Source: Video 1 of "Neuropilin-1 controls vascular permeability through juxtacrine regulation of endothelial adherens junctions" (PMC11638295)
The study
The authors delete neuropilin-1 (NRP1), a co-receptor for the growth factor VEGFA, either in endothelial cells only or in the whole mouse, and test how blood vessels in different tissues respond to VEGFA.

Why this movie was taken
It is the control for the endothelial knock-out: a Nrp1 fl/fl, Cdh5 Cre-negative littermate. A 2000 kDa FITC dextran was injected into the tail vein to label the circulating blood. The sedated mouse's ear was filmed live by single-photon confocal microscopy, with about 0.1 µl VEGFA injected into the ear dermis through a fine capillary needle. Single panel; the FITC dextran signal is shown in pseudocolour, with no colour key (apparently black/blue for low, yellow/white for high). Frame interval, injection time in the movie and scale are not given; no clock or scale bar is visible.

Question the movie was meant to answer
How is the circulating dextran distributed over time in control ear skin exposed to VEGFA?

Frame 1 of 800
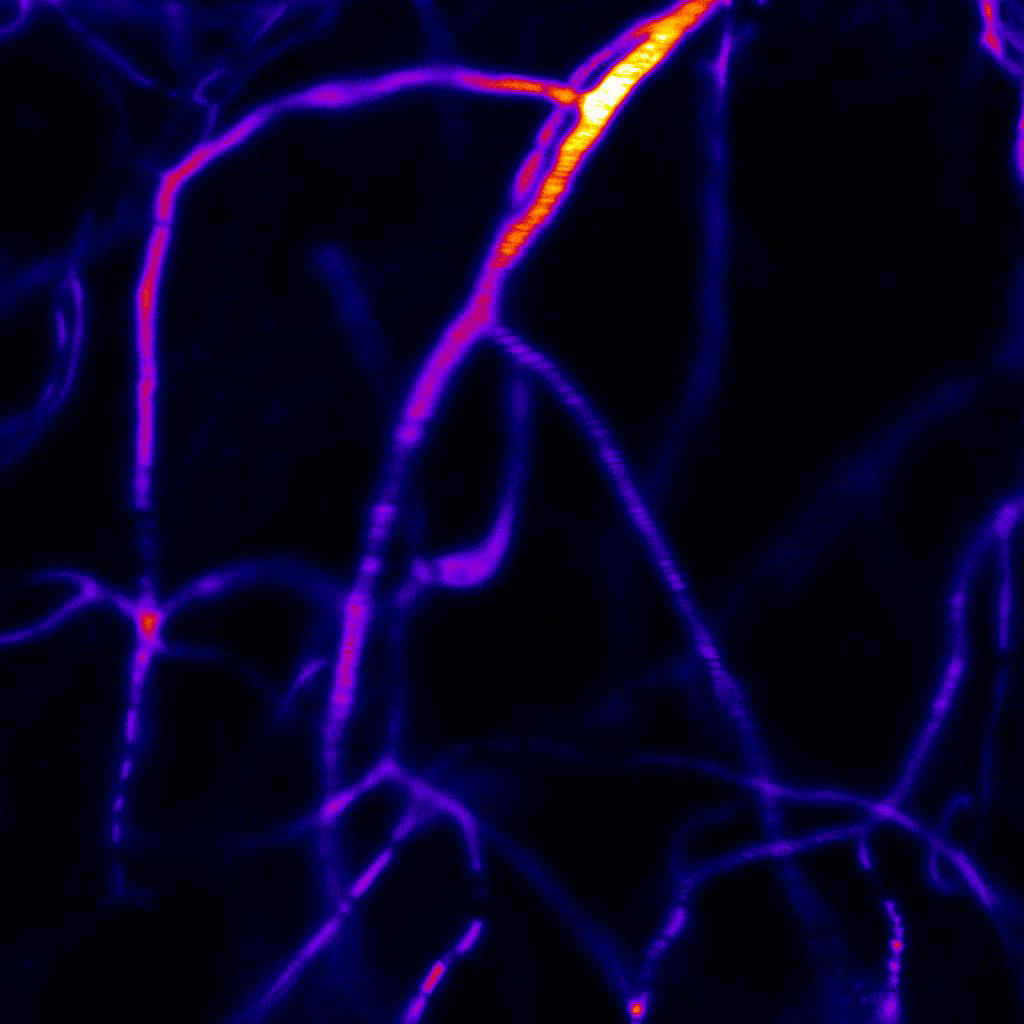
The dermal microcirculation of the ear is carrying dextran-labelled plasma, and its endothelium is holding that tracer in. The largest vessel, with a thinner one running alongside, joins progressively finer branches that link into a capillary mesh; which trunk is arteriole or venule cannot be told from one frame. Red cells exclude the dextran, so the beaded, broken signal in the narrowest capillaries probably reflects cells passing in single file between plasma gaps, and the fine striping in larger vessels probably reflects cells moving during the scan. Dim or fading stretches may simply lie out of focus.

In resting skin, endothelial junctions normally let water and small solutes cross but largely retain a 2000 kDa polymer. VEGFA acts through VEGFR2, with NRP1 as co-receptor, and in other work it loosens VE-cadherin junctions, mainly in postcapillary venules and capillaries. Because these endothelial cells keep NRP1, this ear provides the reference response: dextran appearing in the interstitium would report leakage, and its site and rate would show which vessels open.

Now the tissue between vessels is nearly dark and vessel edges are distinct, with no plume or halo of escaped tracer. The barrier therefore looks intact at this size, apparently a baseline before any visible VEGFA response.

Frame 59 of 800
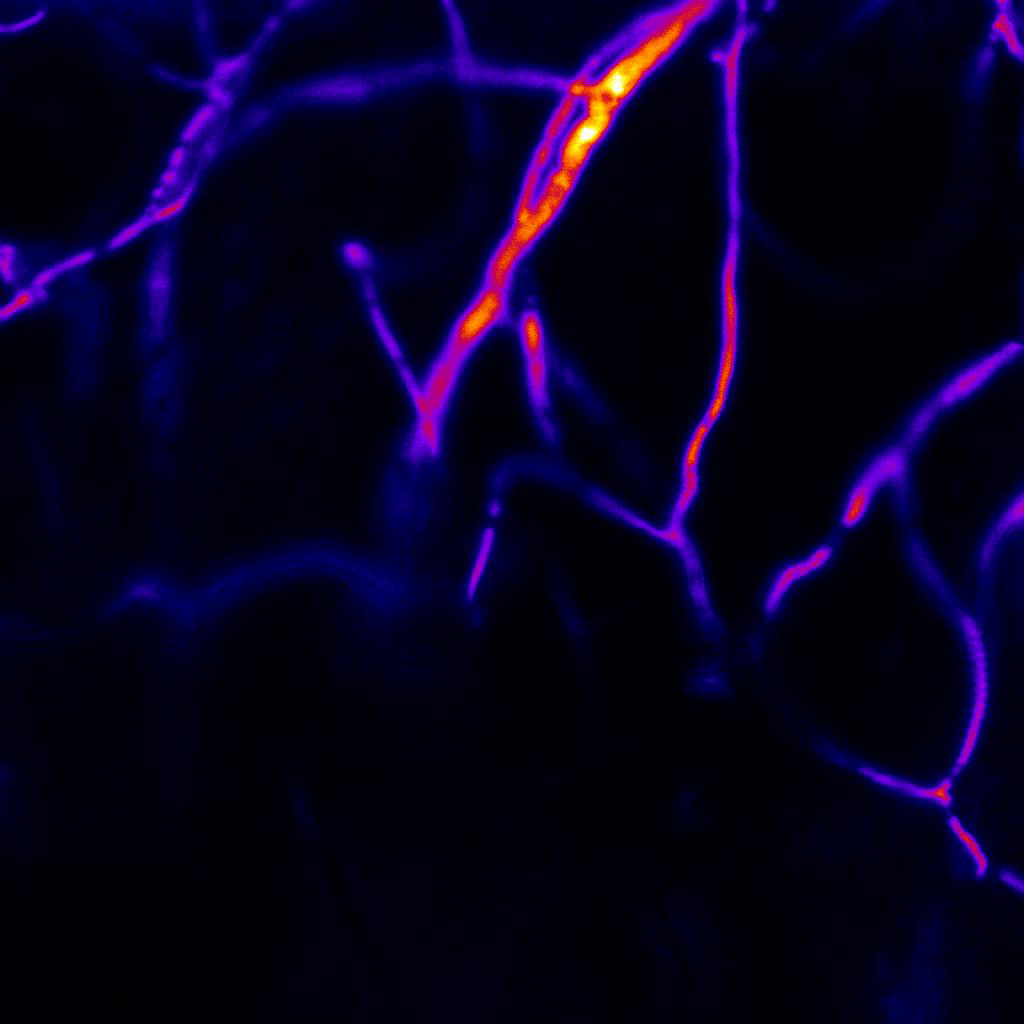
The skin has been physically displaced, but its vessels still retain the dextran. Between frames 1 and 11 the capillary mesh in the lower half of the field vanishes and the main trunk now fades into a blurred stub. Meanwhile, beaded capillaries and a long side vessel that were faint become sharp. Vessels appearing in one region as others vanish suggests tissue tilting through the optical plane, probably because the needle or injected fluid pushed on the dermis, though neither is visible. Compression could also have emptied some of the lost capillaries; the two cannot be separated here.

Afterwards the same branches alternately sharpen and dim, so their brightness reports position at least as much as perfusion. Broken plasma columns still fill the visible capillaries, consistent with continuing red-cell transit.

No spreading haze of dextran surrounds the visible vessels, so they show no VEGFA-induced opening yet, if VEGFA has been delivered. The dark lower region cannot be judged as a barrier while its vessels are hidden.

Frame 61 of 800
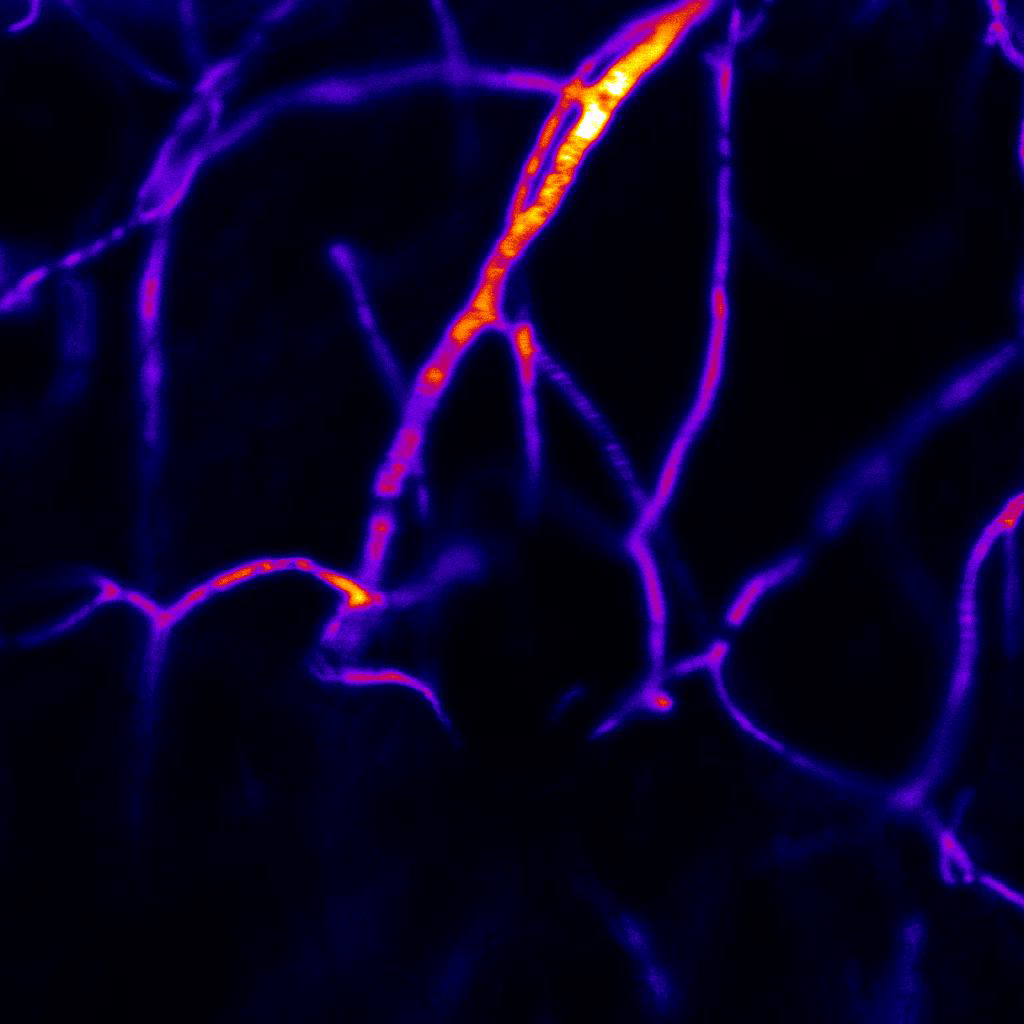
The dermis springs partly back, and vessels that had dropped from view return already carrying dextran. Within a single frame, between 59 and 60, the main trunk sharpens beyond its former blurred stub down to its junction with a side branch, while a neighbouring arched capillary fades. Branch points also shift sideways by unequal amounts, so the tissue is deforming rather than sliding as a block. Probably the needle or the pressure on the skin shifted, though neither is visible.

The returning trunk holds plasma columns broken by dark gaps, probably red cells. This favours displacement from the focal plane over lasting emptying of these vessels, though rapid refilling is possible because the frame interval is unknown. Much of the lower mesh remains hidden.

The endothelium still retains the tracer: vessel edges are clean and the tissue between them stays dark. The soft patch beside the lower trunk appeared with the jump and is probably an out-of-focus branch, not leakage.

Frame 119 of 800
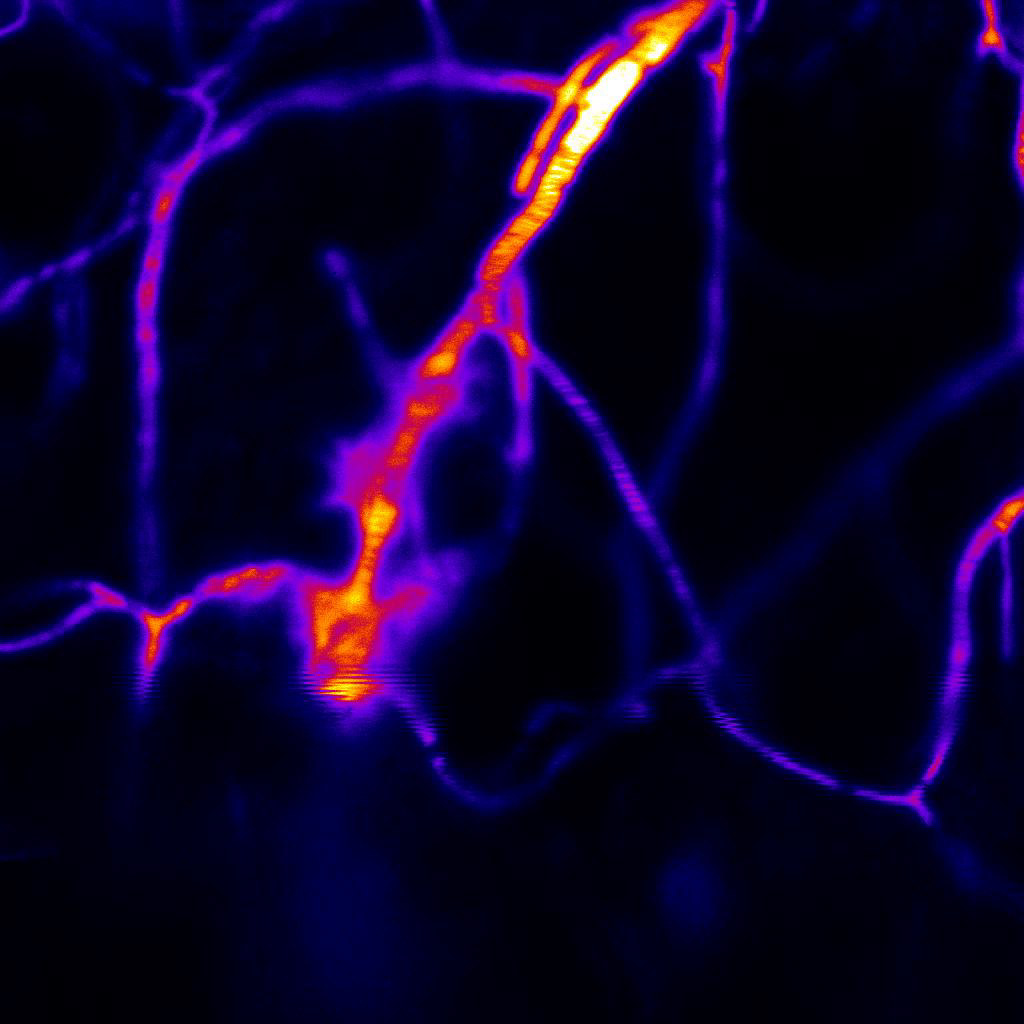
The barrier has opened locally, and at separate places almost together: dextran is escaping from the lower main trunk and from a remote capillary. The tissue tilts out of focus and back around frame 80 and shifts again at 99–103, with vessel edges still clean. At 105 the trunk's junction with its lower side branches begins to swell with signal, and by 119 irregular clouds flank the trunk at several points, which refocusing alone would not explain. A compact spot on a capillary about two-fifths of the field away also appears at 105 and brightens about ninefold by 117, while haze gathers along the trunk's deeper course at the field edge.

Leakage is selective. The upper trunk and most visible capillaries remain sharply bounded, so a general loss of barrier is unlikely. Simultaneous opening of separated vessels fits VEGFA spreading through the dermis and loosening junctions through VEGFR2 with NRP1, and the trunk site suggests, without proving, a venule. In earlier ear work, VEGFA but not PBS given through a similar fine capillary caused leakage [PMC6048163]. That makes one puncture an unlikely sole cause, although leakage begins just after tissue movement and neither needle nor VEGFA is visible.

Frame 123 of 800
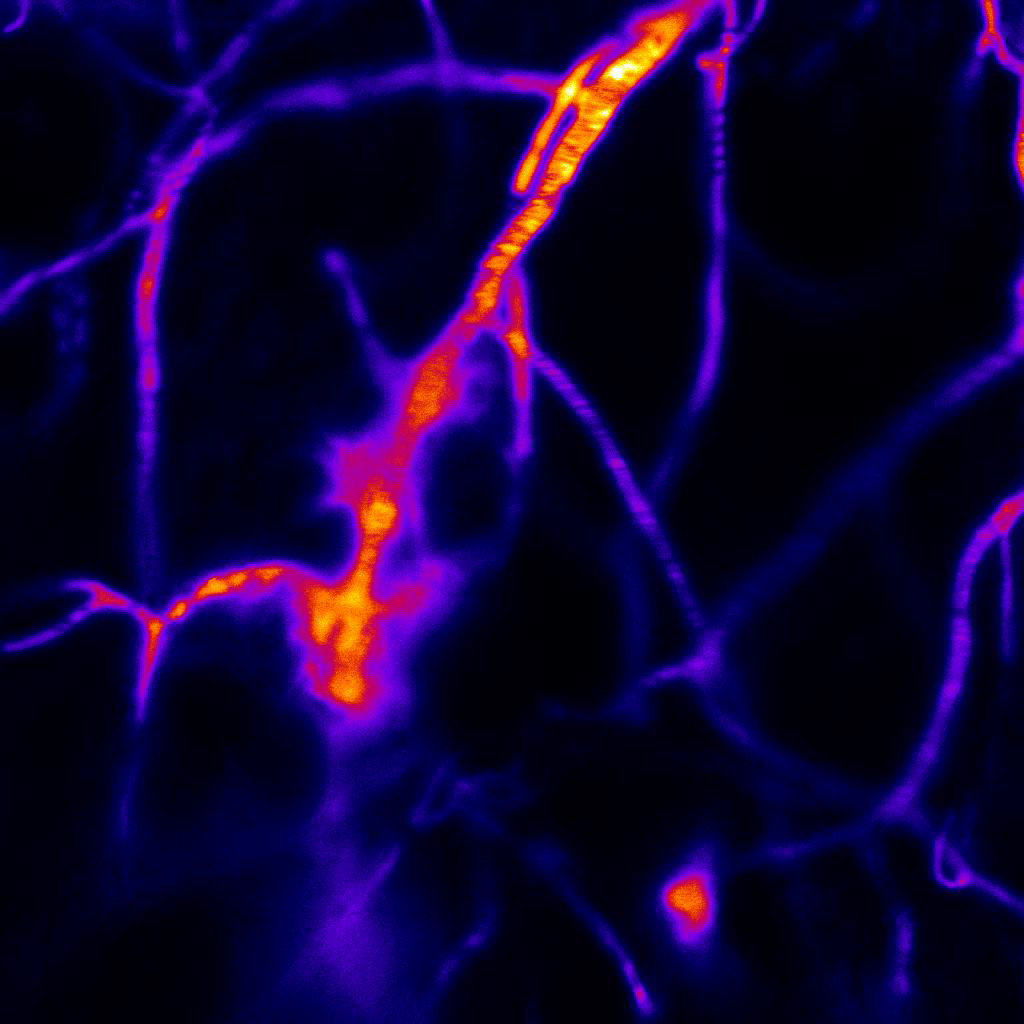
The escaped dextran now proves to be a real deposit in the dermis, with depth, rather than a blur around the trunk. Around frames 119–121 the tissue jumps to another depth. Much of the sharp trunk disappears, but a diffuse cloud remains along its course, with small dark spots that may be cells or matrix excluding the tracer. By 123 the trunk is back and its ragged clouds occupy nearly the same places, so the polymer is lingering in the interstitium beside its exit sites. Its large size and the collagen matrix probably slow its spread. The upper leaking stretch looks fuller, but refocusing could account for that.

The lower tissue returns too, and the compact spot on the remote capillary is brighter than before the jump, with a faint skirt of haze forming below it. Its steady rise since 105, in a plane that was stable until the jump, marks a second leak rather than a vessel seen end-on. The upper trunk and many capillaries still have clean edges, so opening remains local. Movement keeps a mechanical contribution in play alongside VEGFA.

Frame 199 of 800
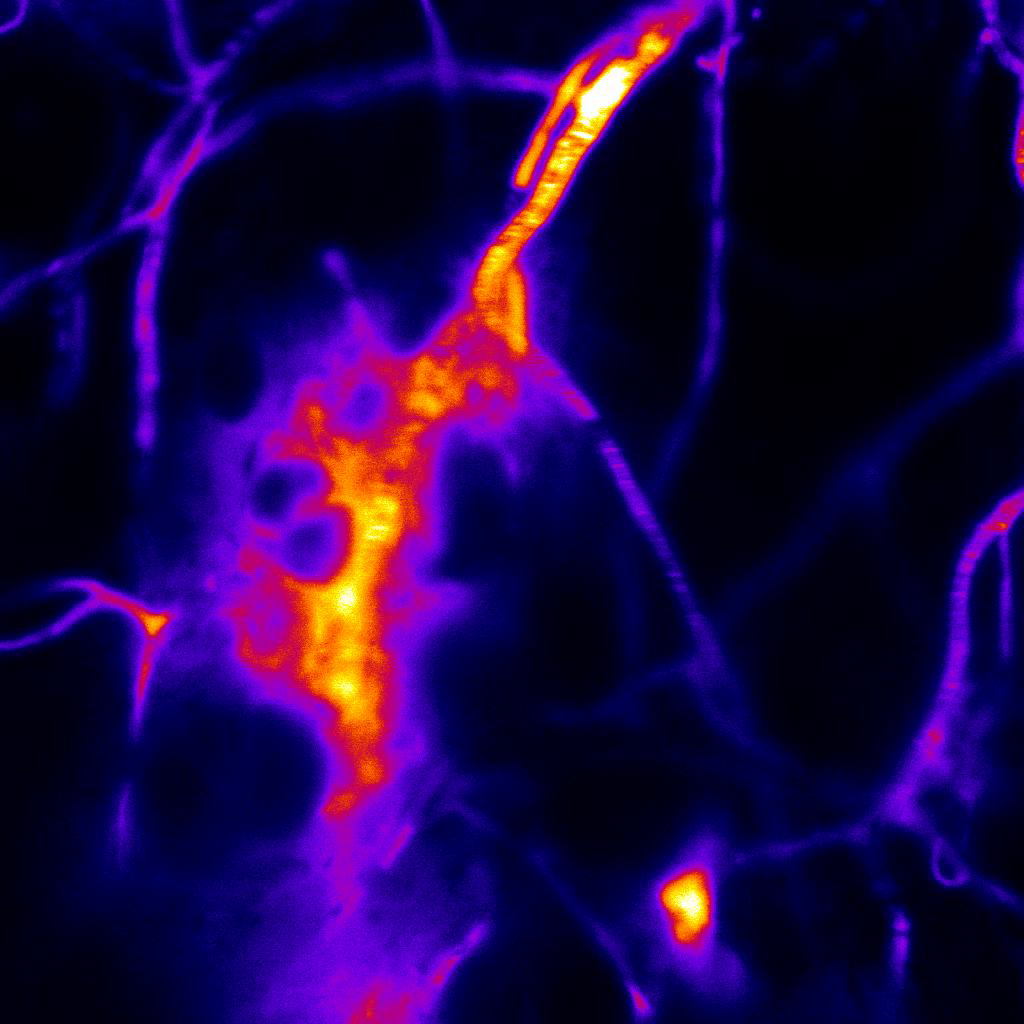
The leaking vessels keep losing plasma into the dermis, and the deposits grow steadily without the tissue jumps that complicated earlier frames. Dextran thickens around the lower trunk, reaches up to the next side-branch junction, and spreads mainly to one flank. There it flows around rounded bodies that exclude it, probably fat cells or other tissue structures. Haze over the trunk's deeper course at the field edge doubles, and the remote capillary leak brightens steeply to about 161, then slows while its halo widens, as expected if tracer pours from one small exit and diffuses outward.

A further, fainter halo emerges beside a separate vessel junction across the field, from about frame 131, and is fuller by 199. This later distant site makes a single needle puncture less likely as the sole cause and favours VEGFA reaching and opening susceptible vessels. The upper trunk and many capillaries still retain tracer.

The arched branch leaving the leaking trunk breaks into fragments by frame 136 and is nearly dark by 161, though its far junction stays bright. It has probably lost plasma flow, through swelling pressure or red cells packing as plasma escapes; local displacement out of focus remains possible.

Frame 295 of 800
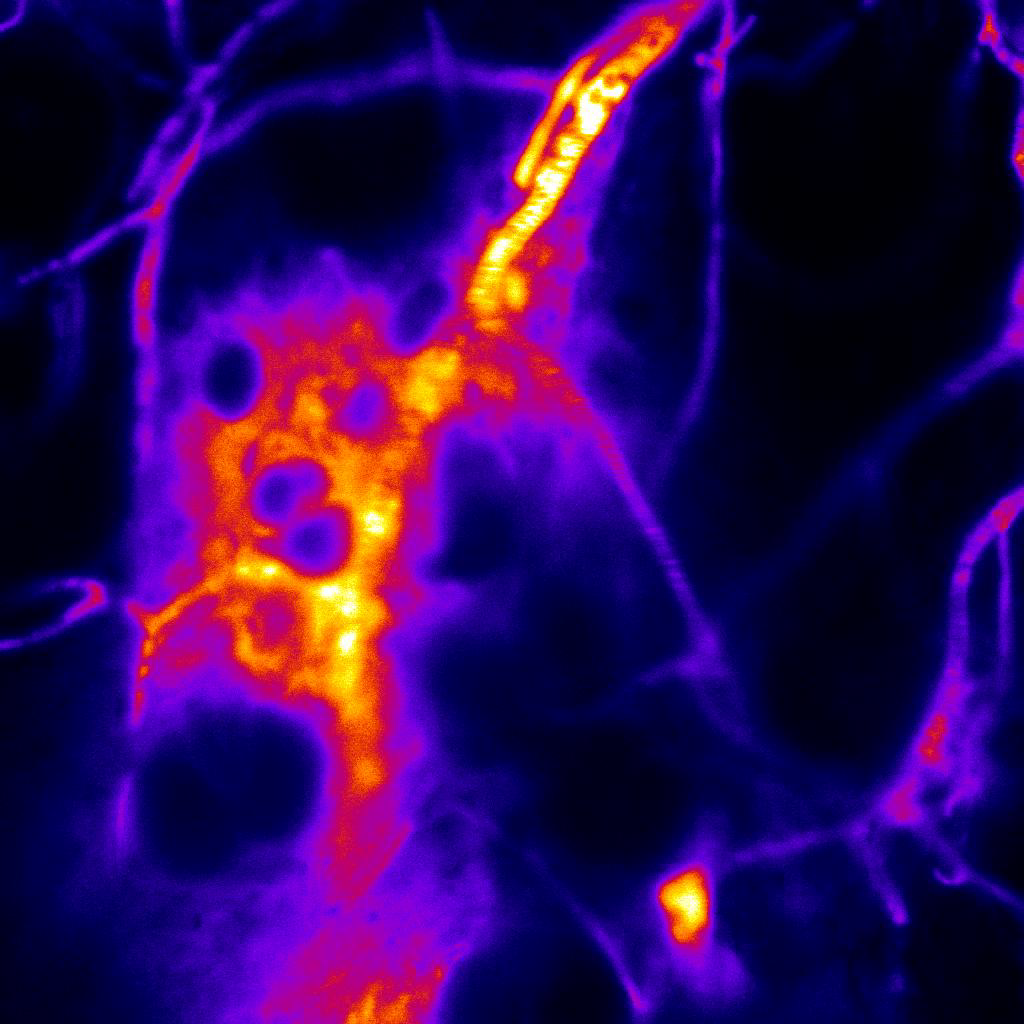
The leak is climbing the main trunk: the stretch just above the side-branch junction, nearly clean-edged until recently, gains a clear halo along one flank by about frame 231 that is fuller by 295. Either new endothelial gaps are opening there, as spreading VEGFA would produce, or dextran is tracking up the vessel from below. The main deposit also brightens and advances to the neighbouring parallel vessel, so plasma escape still outpaces clearance. Rounded bodies stay dark as tracer surrounds them, supporting intact adipocytes or similar structures. The distant junction's halo nearly doubles and the field-edge deposit keeps building. The remote capillary leak instead levels off while its surroundings slowly brighten, so supply there probably no longer exceeds spread.

The arched branch I thought had lost plasma flow lights up again by 247, so its darkening was not lasting; plasma may have re-entered, or the branch returned to focus. Beyond its far junction, a neighbouring capillary is now interrupted. Separate dark cell-sized gaps replace much of the fine striping in the upper trunk, perhaps because blood is slowing: in other ear work VEGFA slowed flow in venules and capillaries [PMC6048163]. Many distant capillaries still retain the tracer.

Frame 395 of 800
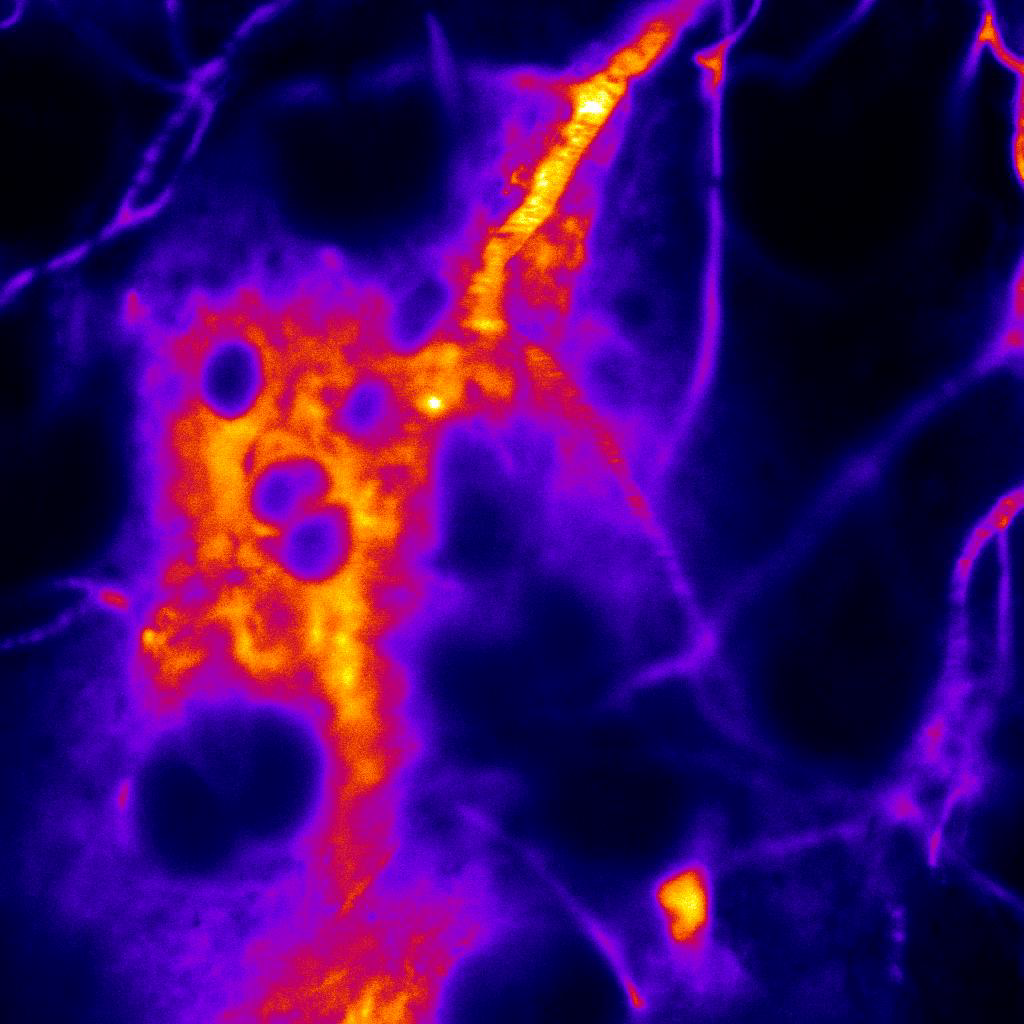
Vessels bordering the leak are now losing their plasma signal one after another. The thin vessel beside the upper trunk disappears by frame 328. The neighbouring parallel vessel, which arches over a large dark body to join the upper trunk, thins along its arch by about 361. Its limb beside the deposit first shows a brief gap near 345, then short bright plasma plugs, and is almost empty from 383 to 395, while the connecting fork stays lit. The rounded bodies in the deposit barely move, so refocusing explains the limb's emptying less well than before, though slight drift could contribute to the arch fading. Probably, plasma loss leaves packed red cells that stall flow, or swelling compresses these capillaries; active constriction is also possible. The arched branch leaving the deposit goes dark again by 312, reviving my earlier idea of unstable perfusion.

Escape continues: the upper trunk now has haze on both flanks, and the halo along the side branch about doubles. The deposit fills in more than it expands, and the lower trunk stands out less from it, as dextran levels inside and outside converge. The distant junction changes little and the remote capillary leak dims slightly, while many other capillaries still retain tracer.

